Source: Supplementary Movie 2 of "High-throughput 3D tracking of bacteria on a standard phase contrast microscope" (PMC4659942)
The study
The authors film unlabelled bacteria swimming freely in a chamber about 300 µm high with a 40x phase contrast objective. Cells away from focus appear as diffraction patterns. To estimate depth (z), each pattern is compared by image cross-correlation with a reference library made from image stacks of 1 µm silica beads; spherical aberration was added on purpose so that patterns above and below focus differ.

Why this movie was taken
It shows the tracking procedure for a single E. coli (listed strain AW405, motility medium) taken from a wider recording. Left panel: the recorded image, re-centred in every frame on the last known x-y position, so the surroundings shift as the cell moves; the black cross is the x-y position the algorithm assigns. Right panel: the best-matching bead library image, not a live cell. Greyscale, no fluorescent marker. E. coli recordings were made at 15 frames per s; no clock is printed. Scale bars 10 µm.

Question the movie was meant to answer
How does the pattern of the tracked bacterium change over time, and how does the selected reference image compare with it?

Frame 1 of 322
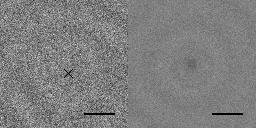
A single E. coli cell is the subject, a rod roughly 1 µm wide and 2 µm long that swims with several helical flagella. From other work on this species, each filament is turned by a rotary motor powered by protons flowing into the cell. Counterclockwise rotation bundles the filaments and drives a run of about a second at some 20-30 µm/s; when phosphorylated CheY switches motors to clockwise, the bundle comes apart and the cell briefly tumbles into a new direction. Runs can point up or down as easily as sideways, so the experiment asks whether a free swimmer's depth can be read from how its dense cytoplasm, which delays light, diffracts out of focus. If playback keeps the 15 frames per s, the movie covers about 21 s, enough for many runs and tumbles.

At this moment the bacterium is probably far from the focal plane, its scattered light spread so thinly that no cell body or clear rings rise above the noise around the assigned position. The matched bead reference, with only a faint dark centre, agrees with a large defocus. One frame cannot show whether the cell is running or tumbling, nor its orientation, and flagella are too thin to see here.

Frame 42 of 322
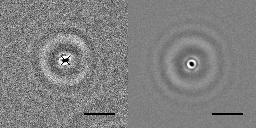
The bacterium lingers far from focus for about 0.7 s, then sets off on a run toward the focal plane. Over the first 11 frames its light is so faint that the assigned position wanders by only about 1-2 µm per frame without a steady heading, and the bead reference hardly changes. A tumble or a very slow stretch fits this, though weak signal makes the position unreliable. From then on its broad, faint rings tighten and brighten without reversing, drawing first into a bright centre and then into a dark core with a bright halo. In the authors' 3D track of this same cell, this run covers roughly 60 µm of depth in 2 s, too fast for sinking or Brownian drift, so the flagella are probably driving it. The cell also steps sideways on a nearly constant heading, mostly by 2-3.5 µm per frame, as expected of a bundled, running cell. In the last frame the step drops to about 1.2 µm and the heading starts to swing, perhaps the beginning of a brief tumble. The pattern alone does not tell me whether the cell is rising or descending.

The bead reference follows the same sequence, which supports the earlier reading of strong defocus. The cell's core now looks less round than the bead's, possibly its rod shape, though the cross obscures it. Another bacterium's rings briefly passed nearby.

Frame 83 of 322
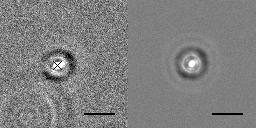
The bacterium completes its run into focus, probably crosses the focal plane, and then turns more than once just beyond it. It begins with a few short steps and a swing in heading of about 50°, then runs on at about 3.4 µm per frame while its rings contract and the core alternates between dark and bright. The pattern is most compact, a small bright spot with almost no rings, about halfway through, which probably marks the crossing; it then becomes a bright disc with a dark rim. The bead series selects the same order, whose lack of mirror symmetry fits the added aberration.

Early on, the core is stretched along the direction of travel, which supports the earlier suspicion of a rod and fits a bundle pushing the body along its long axis. Around mid-interval the sideways heading roughly reverses, with steps near 1-1.3 µm soon after. About 15 frames later the cell nearly stops sideways, at 0.7 µm per frame or less for two frames, and leaves on another heading. Its pattern is steady then, so this is a true loss of speed. In E. coli a tumbling cell turns without advancing for roughly a tenth of a second (PMC8291660, PMC3329434), so tumbles are the probable cause, although I see no filaments.

The rim is darker on two opposite sides, but these keep the same orientation whichever way the cell heads and the bead shows them faintly too, so the optics rather than the rod's tilt probably make them. A second bacterium lies nearby, much farther from focus.

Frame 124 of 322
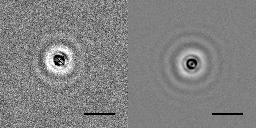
The bacterium turns repeatedly while staying near the focal plane, then begins to leave it on the side it came from. It first passes back through the compact bright spot that marked its earlier crossing, so it has probably recrossed focus within the first few frames. The disc then gains a dark core that by mid-interval is a rod about 3 µm long, close to the cell body itself. The rod lies along the cell's sideways step, as expected of a bundle pushing from behind on a nearly horizontal run. The sideways heading roughly reverses just before this stretch and again after it. Around both turns, and once more later, the steps fall to between 0.4 and 0.8 µm for a frame or two while the pattern hardly changes. Such brief stalls with a new heading are what tumbles would produce, though no bundle is visible.

After the second reversal the core fills in bright, so the cell drifts slightly back toward focus. Within the last 7 frames the core darkens and a broad halo opens, the stages of the first approach in reverse order, so the cell is now retreating on its original side. The bead reference follows each change but stays round where the cell is elongated.

Steps reach nearly 4 µm per frame, about 55 µm/s. This is a fast cell rather than skipped frames, since the authors' real-time wide recording advances frame by frame with this one. Neighbours with wider rings pass at other depths.

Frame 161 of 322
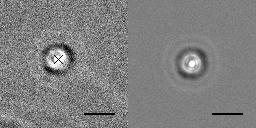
The bacterium makes an excursion in depth on its original side, swimming away from the focal plane and then back through it. Its rings widen for about ten frames, change little for almost a second, then contract through a dark core into the compact bright spot and on to a bright disc with a dark rim. This is the order of the first approach, so the cell has probably crossed focus once more. The bead reference follows the same order.

The cell's longest sideways step, about 4 µm, comes while its depth barely changes, as expected if it was swimming nearly level. Its steps all keep roughly the same sideways sense, swinging less than about 90° as the rings approach their widest and again just before the current frame. The depth reversal would therefore be largely missed in a flat track. One short step of about 1 µm, just as the rings begin to contract, hints at a mild tumble, though a curved run is possible. A chamber wall seems less likely, since the cell earlier came from farther out on the same side.

The broken rim keeps the orientation it had on other headings, so it does not show how the rod is tilted.

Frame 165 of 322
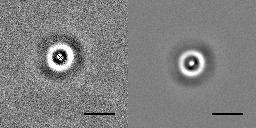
The bacterium swims on through the focal plane and out on its far side, on a nearly straight sideways course. Its four steps are each about 2 µm or slightly more, with the heading swinging only modestly and no pause, so I see no sign of a tumble here. Steady progress both sideways and in depth fits a tilted run driven by a bundle that stays together. Meanwhile the bright disc gains a dark core, widens, and becomes a bright ring around a dark core with a bright point.

The bead reference follows each stage, and the last two stages were never selected during the approach or the earlier excursion. Because the added aberration makes the two sides differ, this places the cell beyond focus, on the side opposite to where it started. The authors' 3D track of this cell agrees. Whether that side is up or down in the chamber, the pattern does not say.

The rim is again darkest on two opposite sides, in the same orientation as on other headings and faintly in the bead, so the optics probably cause it.

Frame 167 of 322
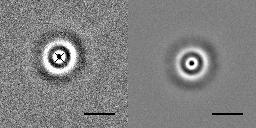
The bacterium continues its tilted run, moving farther from the focal plane on the far side. Its bright ring widens from roughly 9 to 11 µm over two frames, while the central bright point grows into a disc with its own dark centre. The bead reference goes through the same stages, with sharp, closely nested rings that never appeared during the first approach. This supports the reading that the cell has passed through focus and kept going, rather than turning back toward where it came from.

The cell also advances about 2.4 µm sideways per frame on a nearly constant heading. Simultaneous, steady progress sideways and in depth fits motors still turning counterclockwise and a bundle that stays together; I see no sign of a tumble.

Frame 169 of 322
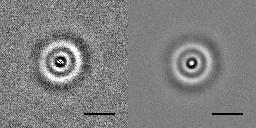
The bacterium keeps receding from the focal plane, but its sideways progress falls off. Its outer ring widens evenly from about 11 to 14 µm across, and its centre reverses from a small dark spot in a bright disc to a bright point in a dark core. The bead reference shows the same sequence, supporting the earlier reading of a continuing retreat.

The cell's sideways step meanwhile shrinks from about 2.4 µm to 2 and then 1.1 µm, and the last step swings in heading by a few tens of degrees. Because ring growth does not slow with it, the bundle is probably still pushing and the cell may be tilting more steeply into depth, by a gently curved path or rotational diffusion. Some true slowing, such as a few motors switching briefly to clockwise, remains possible.

The pattern turns lopsided halfway, then regains symmetry; the bead's centre is also uneven then, so I would not read this as a tumble.

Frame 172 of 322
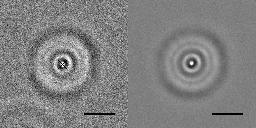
The bacterium now swims almost straight along the optical axis, still leaving the focal plane. Its sideways step drops to about 0.8 µm and then stays at or below roughly 0.5 µm per frame, yet its outer ring keeps widening at a nearly steady pace, from about 14 to 18 µm across. In the authors' 3D track the cell gains roughly 2-2.5 µm of depth per frame here, nearly the pace it had just been keeping sideways. This strengthens the earlier reading that the run steepened and weakens the idea that the cell slowed. A bundle that stays together while the body swings gradually toward the optical axis would explain it. A cell stalled in a tumble should show little ring growth, although a brief partial unbundling that helped it turn cannot be excluded.

The centre goes from a bright point in a dark core, through a faint, uneven stage, to a bright spot with a dark point, and back to a bright point in a dark core. The bead reference matches each stage, so the same kind of core recurs at different depths and only the whole set of rings separates them. A flat track would show this swimmer as nearly stationary.

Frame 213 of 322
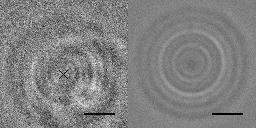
The bacterium ends its steep departure from focus and levels off, swimming mostly sideways far from the focal plane. Its main bright ring widens to about 19 µm during the first third of the interval, then only shrinks slightly and regrows to about 21 µm. Sideways steps meanwhile recover from under 0.5 µm to roughly 2-3.5 µm per frame, so depth stops changing quickly because the cell redirected its thrust, not because it stopped. A tumble or a gradual reorientation could have done this. Capture by a chamber wall could also hold depth steady; the cell is on the opposite side of focus from its start, so its earlier depths do not rule a wall out.

The headings stay close together for about 25 frames while the cell runs level. Shortly before the current frame it takes one short step of about 1.3 µm and turns by roughly 80-90°, then speeds up at once to about 3.5 µm on the new heading. Slowing with a sharp turn makes a tumble the probable cause, although overlapping light from a neighbour may bias the position. The bead reference still follows the ring width but lacks the cell's early lopsidedness, which comes as another bacterium passes beneath the rings and so need not reflect the rod's tilt.

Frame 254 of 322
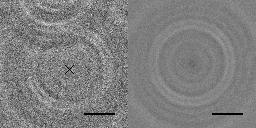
The bacterium makes a shallow dip toward focus and then swims farther away than before. Over the first third, its blurred centre resolves into concentric rings around a bright core; it holds that depth briefly, then passes back through the same stages. By the end its main ring is faint and about 24 µm across. The bead reference retraces the same order, so this is a real depth reversal. Going beyond the earlier 21 µm weakens the idea that a wall was holding the cell there.

Sideways, the sampled steps stay near 3.3 µm on one heading through the turning depth, so the earlier 80° turn was real and not a neighbour's artefact. The heading then swings about 40° and later steps shorten to roughly 2-2.5 µm as the cell recedes, as expected if the flagellar thrust now points more into depth. A mild tumble or rotational diffusion could explain the swing; no bundle is visible. Neighbours overlap the cell's light from other depths, without evidence of contact.

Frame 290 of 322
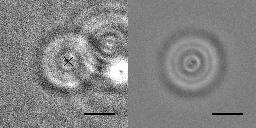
The bacterium turns back at its farthest depth and swims toward the focal plane again. At the turning point it all but stops for one frame, with a sideways step near 0.3 µm, and its heading swings by well over 90°. A tumble probably redirected the run, although a wall encounter cannot be excluded. Its main ring stays near 24 µm across at first, then contracts to about 21, 17 and 14 µm over roughly a second, too fast for sinking. The centre sharpens into a dark point, then a bright one, and the cell is now a disc about 17 µm wide with a dark rim, still short of focus. The bead reference passes through the same stages.

Steps shorten to about 1.2 µm while the ring shrinks fast, fitting a steep run. After a second turn of about 70° they recover, reaching about 3.5 µm as the rings nearly stop shrinking, so the run becomes almost level; in the current frame the step drops again to 1.7 µm.

Neighbours now swim very close sideways. One passes under the cell's rings and adds the off-centre bright spot that the bead lacks, but overlapping light does not show contact, since depths may differ.

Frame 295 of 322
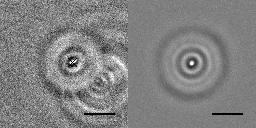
The bacterium breaks off its approach before reaching focus and begins to swim away again, still moving mostly sideways. The main bright ring shrinks slightly at first from about 15 to 14 µm across, holds briefly, then widens to about 16 µm. Meanwhile a bright centre with a dark point gives way to a bright point in a widening dark core. This follows the order of the earlier steep retreat, and the bead reference matches, so a depth reversal is more likely than a neighbour's light distorting the pattern. The change is small, so the path is shallow.

Sideways steps lengthen from about 1.7 to 3 µm per frame, with the heading wavering by a few tens of degrees but never reversing. The cell was already nearly level before this, so only a slight change of pitch is needed to point it out of focus. A mild tumble around the short step, or a gradual turn with the bundle intact, could have done it. A flat track would miss the reversal.

The nearby bright bacterium fades into wide rings, so it is probably swimming out of focus too. Their overlap still shows no contact.

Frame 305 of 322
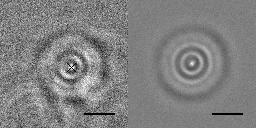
The bacterium levels off and swims mostly sideways, reversing only slightly in depth. Its retreat from focus slows by mid-interval, then it begins drifting back: the inner dark ring grows from about 10 to 11 µm and narrows slightly, while the outer rings barely change. The bead's centre passes from a bright point to a dark one and back to a faint bright one, the same order out and back, so the reversal is probably real though small. Overlapping light from a neighbour makes the cell's own centre a weaker guide.

The sampled sideways steps are mostly 2.5-3 µm per frame, fitting a bundle that keeps pushing on a nearly level run. Late in the interval one step shortens to about 1.7 µm, and the heading swings by roughly 60° before longer steps resume. A mild tumble, with only some motors turning clockwise, could explain this brief slowing and turn, but a smooth turn remains possible. The neighbour falls behind with its rings fading, and the tracked cell swims on, which argues against attachment.

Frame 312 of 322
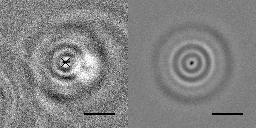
The bacterium ends its slight drift toward focus and starts to swim away again, while it loses speed. The inner dark ring tightens a little to about 9 µm around a bright point, then widens to about 10 µm around a dark point. The bead reference follows that order, so the depth reversal is probably real, though only a few micrometres.

The sideways steps meanwhile shorten unevenly from about 2.7 to 0.7 µm, and the heading swings by roughly 70-80°. The rings widen much more slowly than in the earlier steep retreat, so a steeper path cannot account for the lost sideways motion. The cell has probably slowed, perhaps because some motors turned clockwise and loosened the bundle in a mild tumble. Midway, its rings break into opposing arcs, then close again, a pattern the bead lacks. A tilted rod reorienting could explain this, but so could light from the neighbour overlapping the rings.

A neighbour's light probably adds the bright patch beside the cell, and may bias the last, shortest step; it does not show contact.

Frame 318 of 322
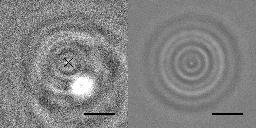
The bacterium picks up speed again and swims farther from the focal plane on a tilted path. Its sideways step recovers at once from about 0.8 µm to 1.7 µm, supporting the earlier idea of a brief slowing. Its main ring widens from roughly 14 to 15 µm, then barely changes until mid-interval, where one step again drops to about 0.8 µm. It next jumps to about 18 µm and reaches 20 µm while steps return to about 1.4-1.9 µm. Little motion in any direction during that short step suggests another brief loss of thrust, perhaps a few motors turning clockwise and loosening the bundle. The heading afterwards is similar, so this was at most a mild tumble, and a neighbour's light may have biased that position.

The bead reference follows the widening rings. Late on, a neighbour's bright patch contracts to a compact, intense disc, so it is probably swimming toward focus as the tracked cell recedes. Their overlap therefore probably hides a large depth gap, not contact.

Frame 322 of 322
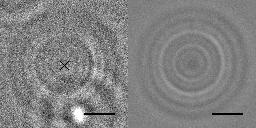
The bacterium steers onto a steep path and keeps swimming away from focus as the movie ends. Its sideways step falls from about 1.8 to 1.4 and then 0.5 µm per frame, yet its inner dark ring widens from roughly 13 to 18 µm over the same frames and the pattern fades. As in the earlier steep retreat, a bundle still pushing while the body tilts would explain this better than a stall. In the last frame the ring barely grows while the sideways step stays small, so thrust may be dropping, but one frame cannot establish a tumble.

The bead reference shows the same widening. Both ends of the interval have a bright ring near 20 µm, but with different rings inside it, so again only the whole ring sequence fixes the depth.

The neighbour shrinks to a bright, elongated spot, probably its rod shape nearing focus. Their sideways gap roughly doubles to 16 µm, which argues against attachment.

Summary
*E. coli* swims in three dimensions by alternating runs, driven by a bundle of rotating flagella, with tumbles that redirect it (known from other work; no filaments are visible here). The authors' real-time wide recording shows the same cells frame for frame, so 15 frames per second holds. This is then a fast cell, at about 40 µm/s through much of the track with steps up to 4 µm per frame.

The cell starts far out of focus, lingers about 0.7 s, then runs toward the focal plane and probably first crosses it near 4.1 s. It turns just beyond, recrosses near 5.7 s, and turns several times close to focus, where its rod-shaped body appears. It makes an excursion on its original side and returns through focus near 10.5 s. It then keeps going and stays on the far side for the rest of the movie. From 11.1 to 11.5 s its run steepens almost onto the optical axis. It then levels off, dips toward focus, and reaches its greatest later distance near 17 s. It approaches until about 19.3 s, turns back short of focus, slows at about 20.7 s, and ends retreating at 21.5 s. Tumbles probably caused the sharper turns.

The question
The movie answers this clearly for the pattern's appearance. The bacterium's diffraction pattern goes from nearly undetectable (frame 1), through soft rings around a small core (frame 42), to a compact bright spot (frame 62) and a bright disc with a dark rim (frame 161). On the far side it becomes sharp nested rings (frames 172 and 295) and finally faint, very broad ones (frame 322). The selected bead image follows these changes, including depth reversals. The bead images chosen before about frame 162 and well beyond focus afterwards hardly resemble each other, so the added aberration does separate the two sides of focus. The authors' 3D track of this cell agrees, spanning roughly 160 µm of depth. The bead image is cleaner and rounder than the cell, whose pattern neighbours often disturb (frame 295). Similar centres recur at different depths, so the whole ring sequence matters. That 3D track comes from the same matching, so nothing here checks accuracy independently, and the pattern alone does not say which side is up.

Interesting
First, the run steepens between frames 167 and 172 without a clear stop: sideways steps fall from about 2.4 to 0.5 µm or less while the rings keep widening. Rotational diffusion or partial unbundling could turn the cell this way. I am fairly confident of the turn, but not of its cause. Filming labelled flagella at high speed, and comparing with smooth-swimming *cheY* mutants, would help separate these.

Second, the cell nearly stalls for one to three frames at several sharp turns, near frames 80, 91, 106, 118 and 256, with steps of 0.3-0.8 µm. In other work tumbles last about 0.1 s and the cell turns roughly in place (PMC8291660), which fits. Confidence is moderate to high near focus and lower for the shorter steps near frames 312 and 315, where a neighbour's light may bias positions. Labelled filaments in dilute cells would test it.

Third, the dark arcs on the cell's rim near focus keep one orientation whatever its heading, and the bead shows the same axis weakly. They therefore probably come from the optics, not the rod's tilt. The elongated core that lies along the heading near frame 102 is a better sign of body orientation. Imaging immobilised rods at known tilts would show whether orientation can be read away from focus.

